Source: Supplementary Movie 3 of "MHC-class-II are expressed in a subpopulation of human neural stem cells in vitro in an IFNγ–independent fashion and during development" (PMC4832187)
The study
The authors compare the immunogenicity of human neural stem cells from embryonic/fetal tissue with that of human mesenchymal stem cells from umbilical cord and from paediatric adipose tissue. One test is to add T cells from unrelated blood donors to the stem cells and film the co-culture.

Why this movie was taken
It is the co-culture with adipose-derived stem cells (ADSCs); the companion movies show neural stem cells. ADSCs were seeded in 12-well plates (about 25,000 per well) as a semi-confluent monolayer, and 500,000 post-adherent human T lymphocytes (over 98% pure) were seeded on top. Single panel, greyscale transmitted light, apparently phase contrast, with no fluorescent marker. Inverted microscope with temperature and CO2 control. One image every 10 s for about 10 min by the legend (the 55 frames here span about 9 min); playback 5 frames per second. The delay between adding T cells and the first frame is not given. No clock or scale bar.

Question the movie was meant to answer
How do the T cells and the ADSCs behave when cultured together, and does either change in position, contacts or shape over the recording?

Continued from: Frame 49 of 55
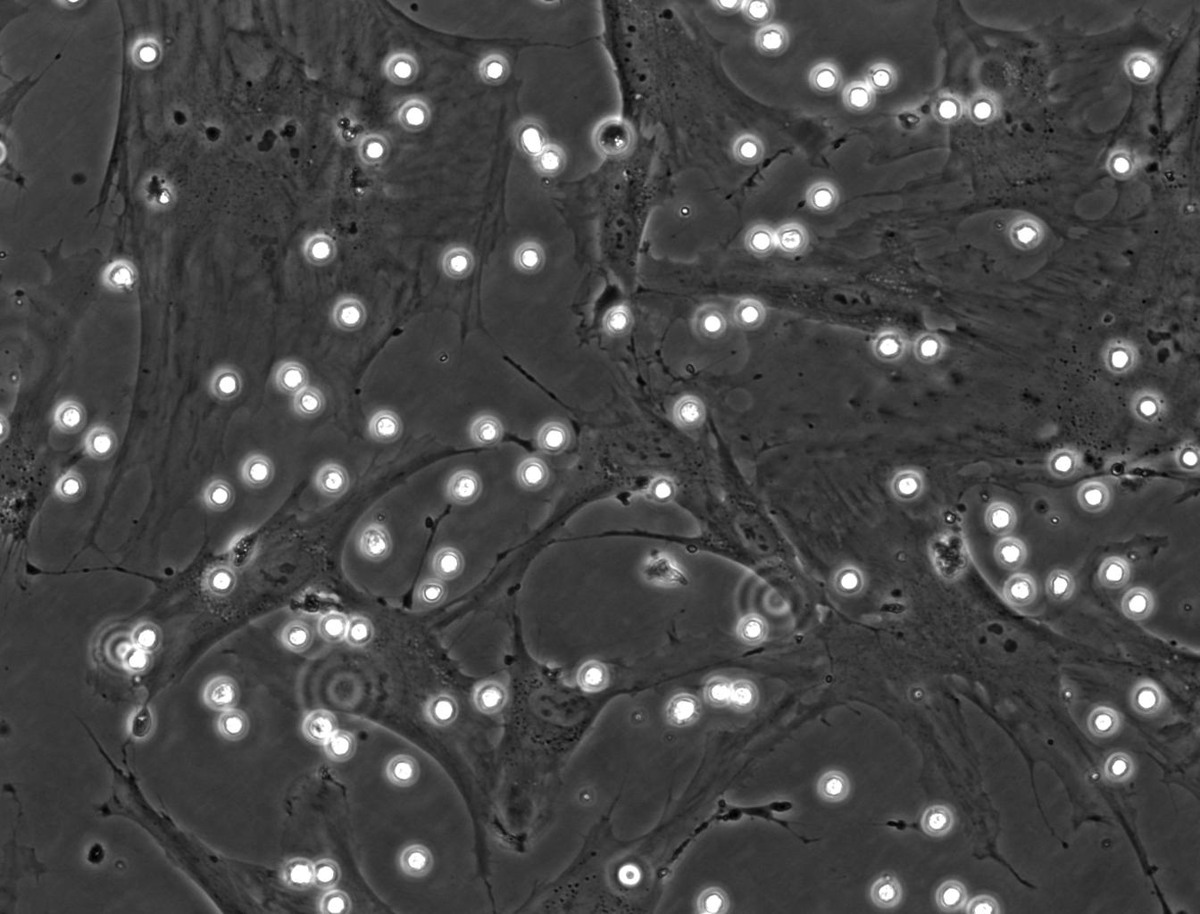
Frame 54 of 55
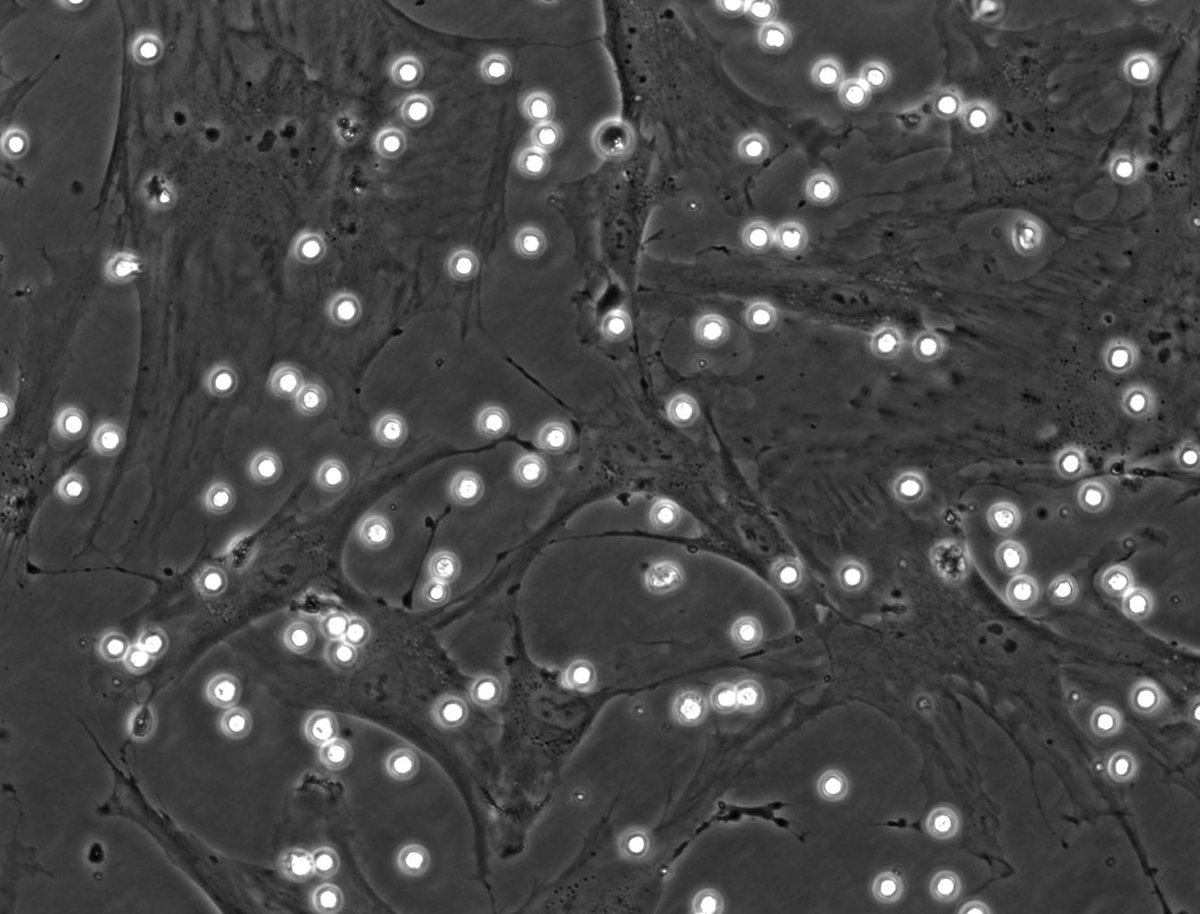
The crawling T cell now stalls. The irregular cell over the central gap draws in its trailing tip and becomes compact, ending close to where it began this interval, and its mottled neighbour rounds up again. Human T cells on an ICAM-1 surface also crawl in a stop-and-go pattern (PMC3428288), so a pause does not undo the earlier advance; weak grip on the plastic could also explain it. Meanwhile the angular T cell over the upper-right gap dims and becomes uneven inside, either flattening or deteriorating.

The T cell lodged at the left-hand stem cell's margin elongates toward that cell. It has put out and withdrawn short tips there before, without leaving its place, and this is the most drawn-out yet. It is the best candidate for a contact-linked change, but earlier tips were withdrawn and this one is too brief to show recognition.

About six more T cells sink into focus. One separates the upper group into a row of three, confirming that its elongated outline was overlap. Another T cell slips off the central stem-cell arch into the gap, mostly within 10 s, then rests, so that attachment was weak. The stem cells ruffle locally but stay spread.

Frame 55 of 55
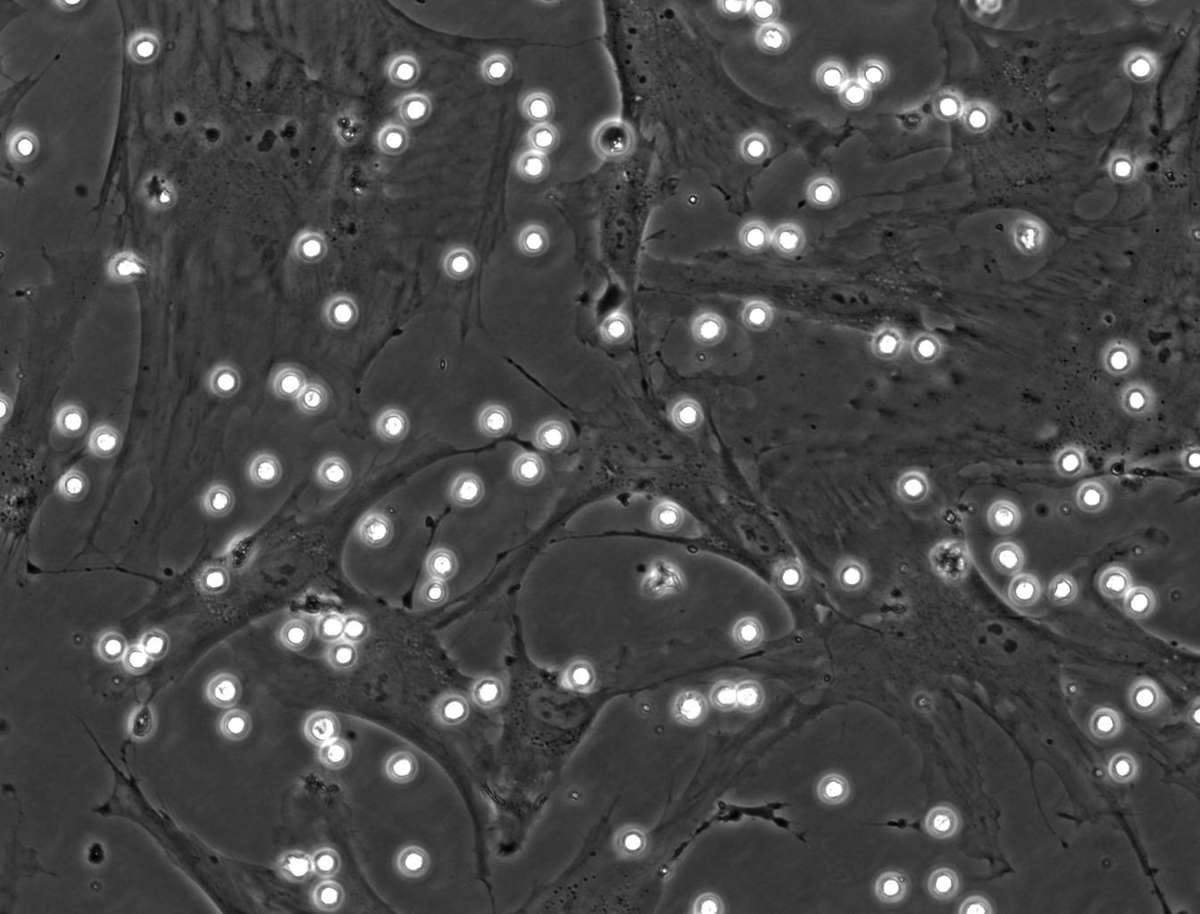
The irregular T cell over the central gap changes shape again: it loses its compact, bright form and becomes dimmer, uneven and angular within 10 s, almost without travelling. This renewed flattening supports repeated attempts at spreading, probably actin protrusion countered by cortical contraction, although blebbing in a damaged cell is still possible. The T cell at the left-hand stem cell's margin keeps its elongated outline and drawn-out tip, so that change persists but shows no broad spreading.

Nearly all other T cells stay round and move a third of a diameter or less in mixed directions, and their pairs and groups persist. No new lymphocyte clearly lands, so sedimentation has largely tapered off here. The stem cells ruffle slightly but stay spread and connected.

Overall, the movie shows T cells settling and touching stem cells without widespread arrest, polarisation or visible stem-cell injury. Ten minutes of mostly loose contact cannot exclude later recognition, and shape alone cannot report MHC engagement.

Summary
Adipose-derived stem cells form a spread, tension-bearing stromal sheet onto which T cells fall under gravity. Frame 1 is probably out of sequence: its T cells are all settled, in an arrangement close to frame 55's. Frames 2–3 show the stem cells alone. T cells appear at frame 4 (nominally 30 s), some of them lumpy, and drift together on currents until about 70 s, then shift only slightly. Settled T cells rise from about 16 at frame 15 (140 s) to about 105 at frame 55 (540 s), mostly by sinking into focus. Jumps at frames 8, 20 and 25, the largest at 20, suggest missing time, so clock times are approximate. Once down, most stay round, move less than a diameter and touch neighbours loosely. One at the left-hand stem cell's margin extends and withdraws short tips from frame 20. From about 330 s another, over the central gap, becomes irregular, then advances about three diameters in one direction between frames 39 and 50 with a tip trailing, and stalls. This is probably crawling by actin protrusion and myosin contraction. The stem cells ruffle, fold and re-spread their margins throughout, but stay attached and connected.

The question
The movie answers partly. T cells change position clearly, through drift (frames 4–8) and sedimentation (frames 20–54), with convincing crawling in only one cell (frames 39–50). They gain contacts with stem cells and each other, but many slip or separate (frames 14, 44, 54). Most keep their round shape. The exceptions lie mainly over gaps (frames 29–55), apart from the T cell at a stem-cell margin, whose tips come and go (frames 20–49) before it elongates (frames 54–55). Stem cells hold position and connections while reshaping local edges, with or without T cells touching. No widespread arrest, spreading or killing appears. Without an MHC marker, activation readout or matched control, and over some ten minutes, this cannot establish whether recognition occurred.

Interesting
1. A minority of T cells change shape while neighbours stay round, and one travels. If a T cell is about 7 µm across, it covers roughly 10 µm per minute, within the range of activated human T cells on ICAM-1 (mean 5, maximum 12.7; PMC3428288). It could be a previously activated or memory cell. Moderate confidence in crawling, low in the cause. If frame 1 postdates frame 55, its several irregular cells suggest the fraction or position changes later. Test with viability dye, memory markers, calcium imaging and tracking for an hour.

2. Some T-cell pairs persist and slide together (frames 27–29), although others part. T cells may adhere to each other more readily than to stem cells, perhaps through LFA-1 and ICAM; shared flow is an alternative. Low confidence. Test by blocking LFA-1, applying controlled shear and substituting inert beads.

3. Stem-cell lamellae fold and smooth within seconds to minutes without T-cell contact (frames 14–16, 25–27). This suggests high baseline actin turnover, possibly stirred by medium disturbance. High confidence in the behaviour, low in the trigger. Test with an actin reporter, medium-only addition and Rac or Arp2/3 inhibition.

